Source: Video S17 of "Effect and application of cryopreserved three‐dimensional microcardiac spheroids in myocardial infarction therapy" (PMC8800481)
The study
The authors make cardiomyocytes from human pluripotent stem cells, select them by the surface protein CD71, and form them into three-dimensional aggregates called microcardiac spheroids. They test how these aggregates cope with low oxygen, freezing and passage through a 27G syringe, and use them in a rat model of myocardial infarction.

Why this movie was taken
The text cites Videos S14 to S17 together with the figures on aggregate size, syringe passage and formation in a spheroid-forming dish. It is a greyscale, single-panel view that appears to be transmitted light, with no fluorescent marker apparent. One aggregate lies in the central opening of a grid of bars that the paper does not identify. Whether it was frozen or passed through a syringe is not stated. No clock or scale bar is printed; frame interval and scale are unknown.

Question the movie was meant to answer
What are the shape, integrity and activity of the aggregate over the clip, and does anything change?

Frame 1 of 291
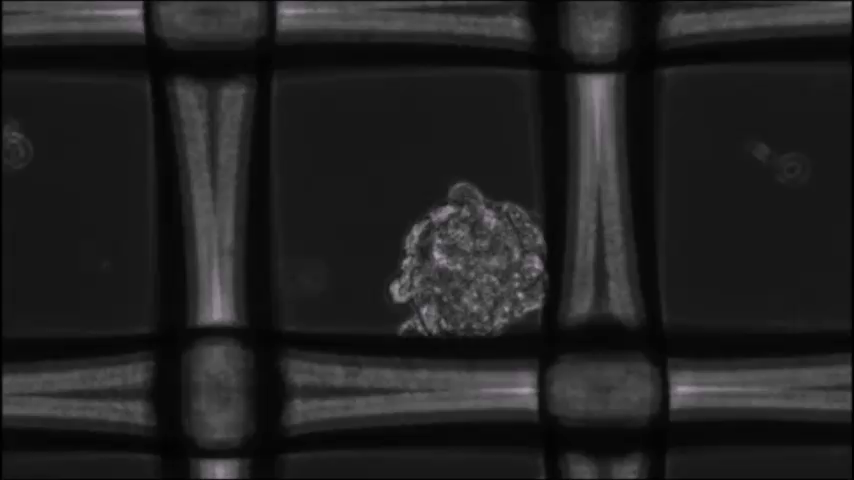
The aggregate is a cluster of cardiomyocytes made from human pluripotent stem cells, and in this first frame it holds together as one compact, roughly round body. In such clusters generally, cadherin junctions and desmosomes bind the cells, and gap junctions pass the action potential from cell to cell. Immature cardiomyocytes often fire spontaneously: each depolarisation lets calcium in through L-type channels, the sarcoplasmic reticulum releases more, and the sarcomeres shorten. If coupling is intact, the whole cluster should twitch as a unit; if it is broken, regions would beat separately or stay still. That is what the clip can test, although a single frame cannot show beating and the aggregate's handling history is unknown.

The cells are packed tightly enough that the interior looks dense and granular in transmitted light, with few individual borders resolved. The surface is less even: a smooth, rounded protrusion bulges from the top and smaller knobs project from the side. These are probably loosely attached cells or membrane blebs, and they could reflect incomplete compaction or damage; one image cannot separate these. The aggregate rests at the corner of its opening, close to the bars, which could hide part of its edge. Only a few small round bodies, possibly single cells, lie in neighbouring openings, so there is no sign of widespread shedding here.

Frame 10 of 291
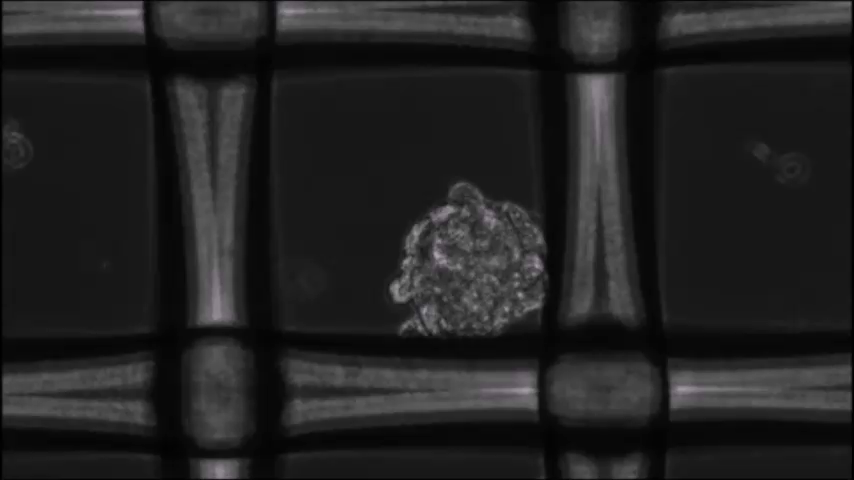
The aggregate shows no contraction over these first frames: its outline, its granular interior, the rounded protrusion and the side knobs all keep their shape and place, with no shift of the surface toward the centre and no region moving on its own. The cardiomyocytes are therefore either between beats or not beating at all. In other cultures of stem-cell-derived cardiomyocytes, spontaneous beats are often one to several seconds apart. If the clip was recorded at ordinary video rate, these nine frame steps cover only a fraction of a second and could easily fall within diastole, when calcium has been pumped back into stores and the sarcomeres are relaxed.

The steady protrusion does not settle whether it is a cell or a bleb, because blebs generally grow and retract over tens of seconds. No cells detach, so the junctions holding the cluster together show no sign of failing so far.

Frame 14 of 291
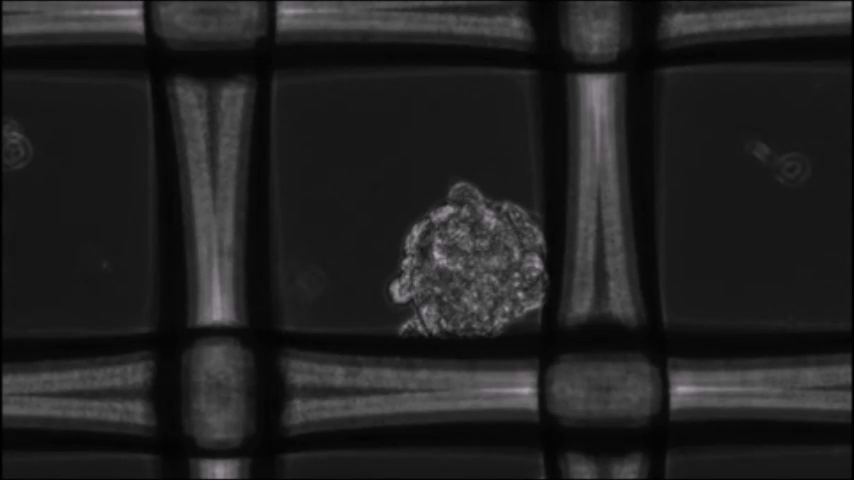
The cardiomyocytes remain mechanically quiet: across these four further frame steps the aggregate's edge, the rounded protrusion and the side knobs all stay in place, and no part of the cluster shortens or pulls on its neighbours. The fine interior texture looks slightly different in the latest frame, but with no accompanying displacement this is more likely compression than sarcomere shortening.

A propagated beat would probably draw much of the surface inward and then let it relax, so no contraction large enough to see occurred in this interval. That still fits a pause between beats as well as a cluster that is not beating, since the time covered is unknown and may be very short. The knobs stay attached and no new loose cells appear, so the aggregate remains intact.

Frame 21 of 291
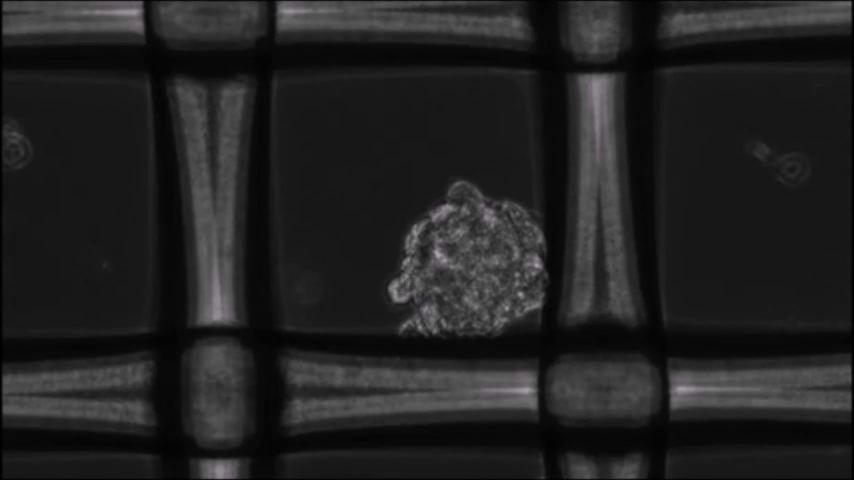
The cardiomyocytes contract at the end of this interval. The cluster lies still through frame 20, then in a single frame step most of it moves: the side knob and the rounded protrusion jump outward by a little under 1% of the cluster's width, and the interior granules shift and smear, while the bars stay essentially in place. The change is many times larger than the frame-to-frame variation before it, and it differs from place to place, so neither stage movement nor ordinary image noise explains it.

This is probably the start of a twitch: calcium release lets sarcomeres shorten, and the fast onset is what a synchronised discharge would give. Cell volume hardly changes during a twitch, so shortening along one axis can push the surface outward along another. The free surface bulges away from the corner where the cluster rests, which would fit cells shortening against the bars; my earlier expectation that the surface would mainly draw inward was too simple. Knob, protrusion and interior start within the same frame, consistent with electrical coupling across the cluster. A return to the previous texture and edge position would complete the case. The knobs and protrusion remain attached, and no cells are shed.

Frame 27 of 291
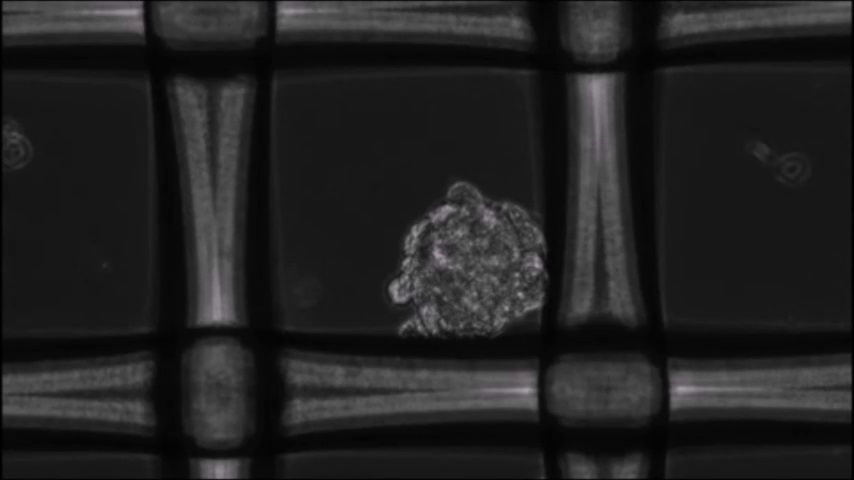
The cardiomyocytes complete the contraction and begin to relax. The displacement that started at frame 21 peaks at 22 to 23, holds until about 25, and has fallen to roughly 40% of its peak by frame 27. The knob and protrusion slide back toward the cluster as the interior granules return toward their earlier pattern. A fast rise, a short plateau and a slower, decaying return are what a cardiac twitch should give: calcium released within milliseconds starts the shortening, and its slower removal into the sarcoplasmic reticulum and out of the cell sets the relaxation.

The movement is not uniform. The free surface is pushed outward most, interior granules shift less and partly in other directions, and the flank between the knob and the protrusion hardly moves. The cluster is therefore being deformed from within rather than carried bodily. One cycle cannot show whether the beat is spontaneous and repeating. The surface recovers without tearing or shedding, so cell–cell adhesion carries the load.

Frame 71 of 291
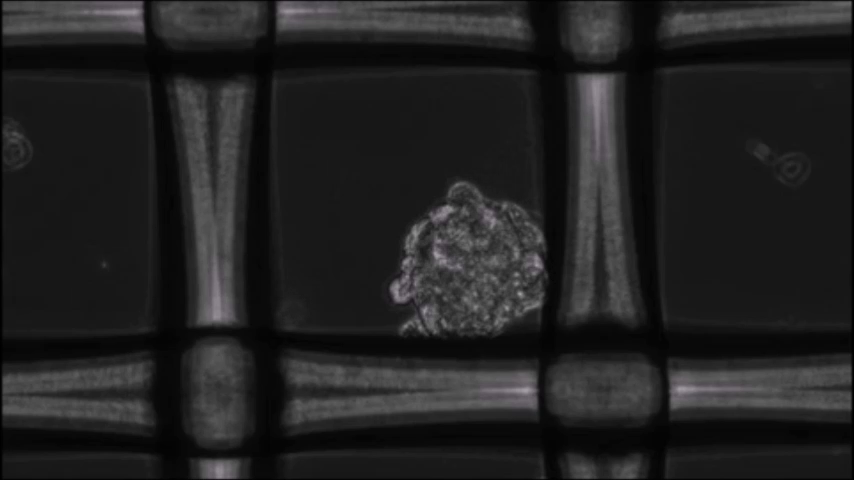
The cardiomyocytes finish relaxing and then beat again, so the first twitch was not a single event. A second contraction reaches its peak at frame 46, about 25 frames after the first, and moves the cluster in nearly the same pattern: knob and protrusion outward, granules above the bright interior patch displaced, bars still. The displacement falls below half by about frame 51, leaving a small tail that fades over the following frames. The repeat of both pattern and size points to the same cells shortening each time, probably through spontaneous firing, since no stimulus is visible.

By frame 71 the cluster has returned to its resting form. The bright patch looks more curved here than at frame 27 because frame 27 caught the cells still relaxing; it does not show a slow rearrangement.

Two out-of-focus bodies move through the medium. A small one creeps toward the bars on the open side of the cluster. A larger one, about a third as wide as the aggregate, emerges from beside the nearer bar around frame 40 and drifts across the protrusion's side of the cluster. They are probably loose cells or debris; neither is seen leaving the aggregate. The knobs stay attached.

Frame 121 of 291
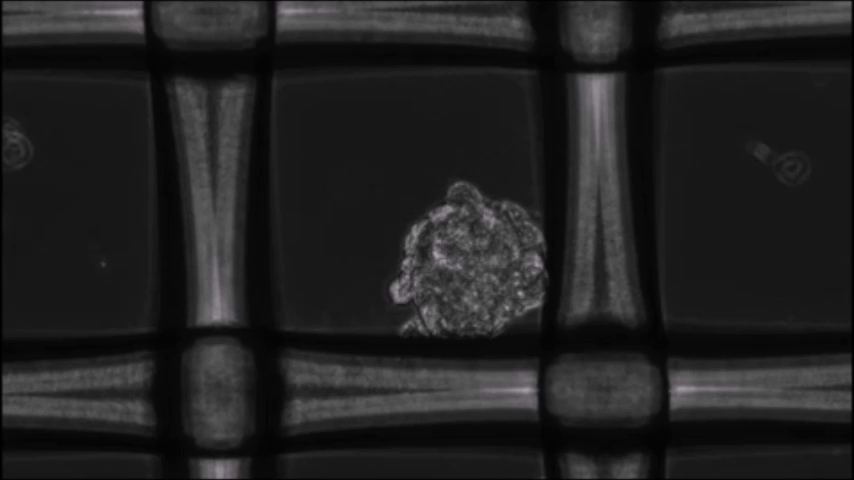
The cardiomyocytes beat twice more, near frames 76 and 101. Each time the knob and protrusion move outward, the interior granules shift with them, and the cluster returns to the same resting form. With the earlier beats, the gaps are about 25, 30 and 25 frames, a fairly regular but not exact rhythm, as expected of cells that depolarise spontaneously rather than follow a pacing signal. At the start of the frame 76 beat, a part-way frame at 74 already shows the knob, protrusion and interior moving together, so no region leads by a visible delay. That is consistent with gap-junction coupling, although a conducted wave would cross a cluster this size too quickly for these frames to show its direction.

The large out-of-focus body passes across the cluster during this interval, leaves beside the knob after frame 100, and fades toward the bar. It changes contrast locally as it crosses but does not stick, and the cells beneath keep their shape. The smaller body reaches the bar. The aggregate itself stays in place between beats, firmly resting or adhering, and sheds no cells.

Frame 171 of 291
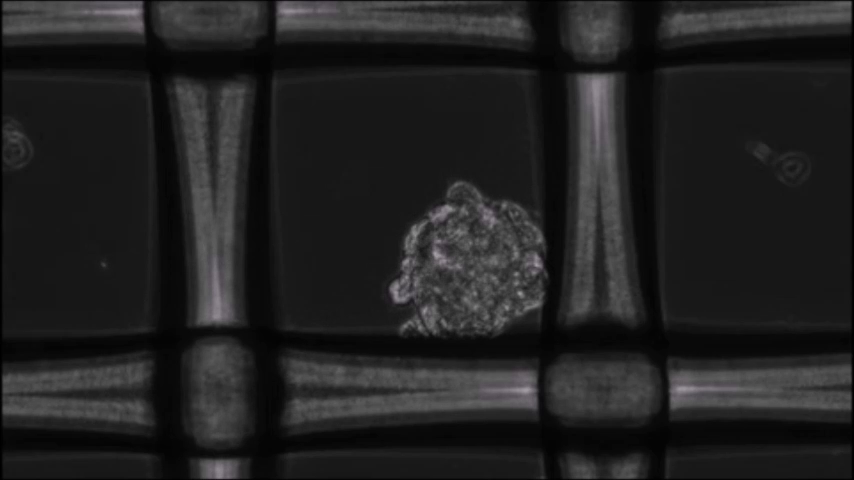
The cardiomyocytes keep beating, with contractions at about frames 136 and 161. The gap before the first is 35 frames, longer than the 25 to 30 seen so far, and the next shortens back to 25. The rhythm is therefore uneven, while the size and pattern of each contraction hardly change. This suggests that the variation lies in when the cells fire rather than in how strongly they shorten; a pacemaking cell group whose slow diastolic depolarisation reaches threshold at varying times would do this. A failed beat would be expected to leave a gap near twice the usual one, and the 35-frame gap is well short of that.

In each beat the knob and protrusion move outward by roughly 1% of the cluster's width within one or two frames and are half recovered about five frames after onset, followed by a slower tail. By frame 171 the protrusion, knob, interior patch and flank seams have returned to their resting positions. The edge facing the bar moves slightly inward, away from it, as the free side bulges, so shortening against the corner probably helps push the free surface out. No cells detach.

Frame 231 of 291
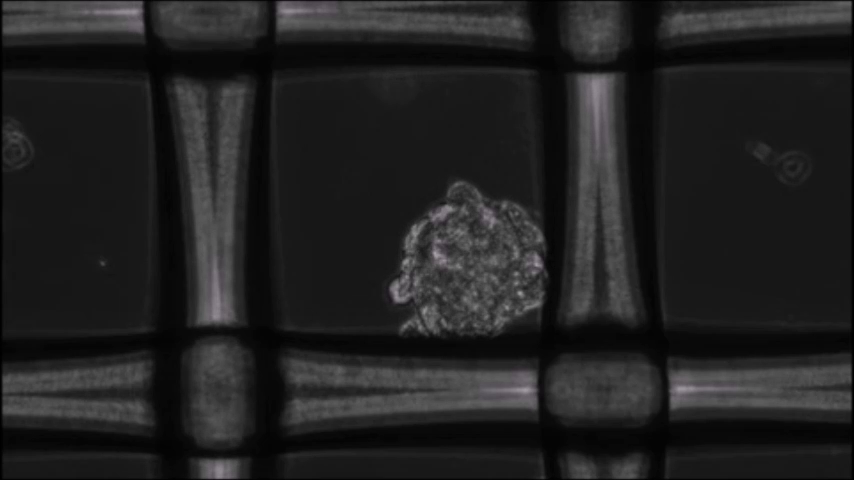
The cardiomyocytes contract twice more in this interval, near frames 184 and 211. Both beats displace the knob, the protrusion and most of the visible interior in the same pattern as before, and both relax fully. The gaps, 23 and 27 frames, are again close but unequal, so the spontaneous rhythm persists without a clear trend toward faster or slower firing. Peak displacement is also steady, which argues that the cells are not tiring or losing their coupling over the clip so far.

The rise at frame 184 takes two or three frames to complete, with all regions advancing together. That probably reflects where the frames happened to fall within the upstroke, rather than a slower contraction. By frame 231 the cluster is at rest in its earlier form.

A faint, out-of-focus body appears near the far edge of the opening from about frame 210. It is probably a loose cell or debris drifting in the medium, and nothing is seen leaving the aggregate. The protrusion survives repeated movement without growing or retracting, so it looks more like an attached cell or persistent bulge than an actively cycling bleb, unless the clip covers only seconds.

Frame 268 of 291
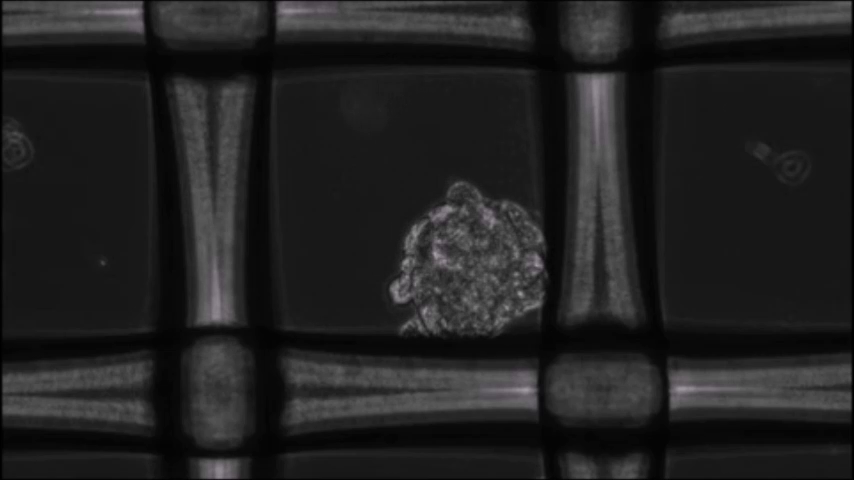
The cardiomyocytes beat once at the start of this interval and then pause. The contraction begins at frame 233, only 22 frames after the one before and the shortest gap so far, and the knob and protrusion recover over the next ten frames or so. From about frame 245 to 268 the cluster lies at rest: the protrusion, knob, interior patch and flank seams hold still, with no stroke or collective shift of the granules. A short gap followed by at least 35 frames without another beat makes the irregularity clear. An early discharge followed by a delayed recovery is one possible cause, but a single pair cannot establish it.

The faint, out-of-focus body glides gradually across the opening. Its steady, one-way path suggests passive transport by slow flow in the medium, and it is probably a loose cell or debris. Such small, smooth steps also hint that frames are closely spaced in time, as does the fact that each beat spans several frames. The aggregate stays put and sheds no visible cells. Beating shows that at least some cells are alive and excitable, though not that all are healthy.

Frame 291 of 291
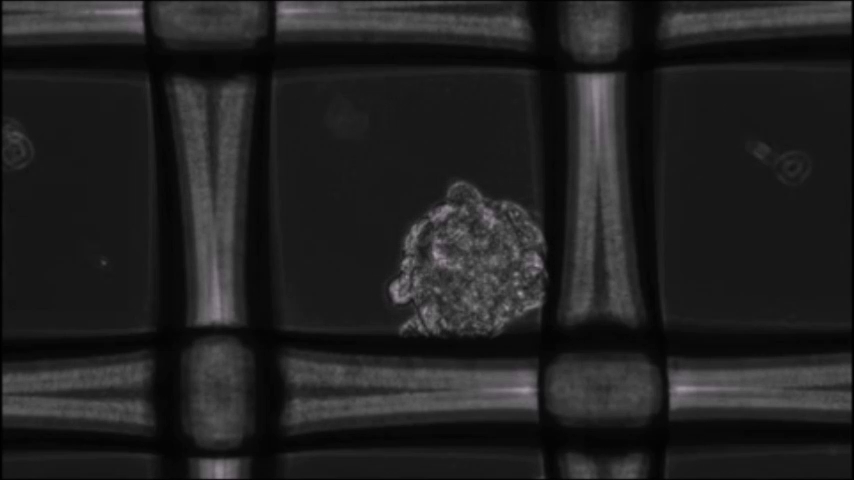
The cardiomyocytes end their pause with another contraction at frame 271, 38 frames after the last and the longest gap in the clip. The knob and protrusion move outward by about the same small distance as before, the interior shifts in the familiar pattern, and the cluster relaxes to rest by the last frames. The return of a beat of ordinary size shows that the cells had delayed firing rather than stopped, and that enough calcium was available for a normal twitch.

The faint loose body keeps drifting slowly and its edge becomes a little clearer, which suggests that it is approaching the focal plane, perhaps by settling as the medium carries it. The aggregate is not carried with it.

Over the whole clip the cluster makes ten small, brief contractions with unequal gaps and finishes in the shape in which it began. Most of its visible area takes part each time, so contraction is shared across the cluster, although stiff or non-contracting cells could be moved passively by their neighbours. Cell–cell adhesion holds throughout. Force and the fraction of living cardiomyocytes would need a known scale and calcium or viability imaging.

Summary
The cardiomyocytes beat throughout the clip. The cluster contracts ten times, near frames 21, 46, 76, 101, 136, 161, 184, 211, 233 and 271. Each beat rises within one to three frames, stays above half its peak for about 5–7 frames, and relaxes with a slower tail. The movement is small: the side knob and rounded protrusion shift outward by a little under 1% of the cluster's width. It is widespread, however, with about 80% of the visible area moving in nearly the same pattern each time, while the bars stay nearly still and stretches between beats show almost no motion.

In such cells generally, depolarisation triggers calcium release, sarcomeres shorten, and slower calcium removal lets them relax. Gap junctions spread the signal, while cadherins and desmosomes transmit force. Between beats, from frame 1 to 291, the cluster keeps its shape, attachments and position, with no visible shedding. Three out-of-focus bodies drift past, one of them across the cluster between about frames 60 and 110, probably carried by the medium.

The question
The movie answers most of it. Shape and integrity are clear: frames 1, 71, 231 and 291 show one compact, roughly round aggregate with the same protrusion and side knob. Activity is clear too: frames 270 and 272 show rest and contraction side by side, and the cycle repeats ten times. All parts start within the same frame, consistent with coupling, but a conducted wave would be too fast to see. Nothing trends over the clip; only the gaps between beats vary.

Rate is unknown without a clock. If the file plays at 30 frames per second, the mean gap of about 28 frames would be near 65 beats per minute, similar to the 58 and 66 reported for other stem-cell-derived cardiomyocyte aggregates (PMC3984432). Force, the fraction of living cells and any effect of freezing or syringe passage remain unknown. Video S16 of the same paper shows single cells gathering into clusters in a similar grid, so the bars are probably those of the spheroid-forming dish.

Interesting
First, the gaps vary from about 22 to 38 frames, by about 20% around their mean. Every fifth frame nearly repeats the one before, so timings carry an error of about a frame, too little to explain this. No gap reaches twice the usual, and beat size stays constant, so dropped beats are less likely than variable pacemaker timing. Beat-rate variability is known in stem-cell-derived cardiomyocytes (PMC6773847). I am confident in the unevenness, less so in its cause; timestamped calcium or voltage imaging, with and without pacing, would test it.

Second, the free surface bulges outward in each beat, while the edge against the bar draws slightly inward. Shortening against the corner could push the free side out, although tilting or movement out of focus could contribute. Confidence in the pattern is moderate to high, in the mechanism low. Motion tracking of free and confined aggregates at several depths would separate these.

Third, the protrusion and knob survive ten beats without visible change. They may be firmly attached cells moved passively, rather than cycling blebs. Confidence is moderate about persistence, low about identity. Membrane, nuclear, troponin and viability labels would show whether they are living cardiomyocytes, other cells or damaged material.

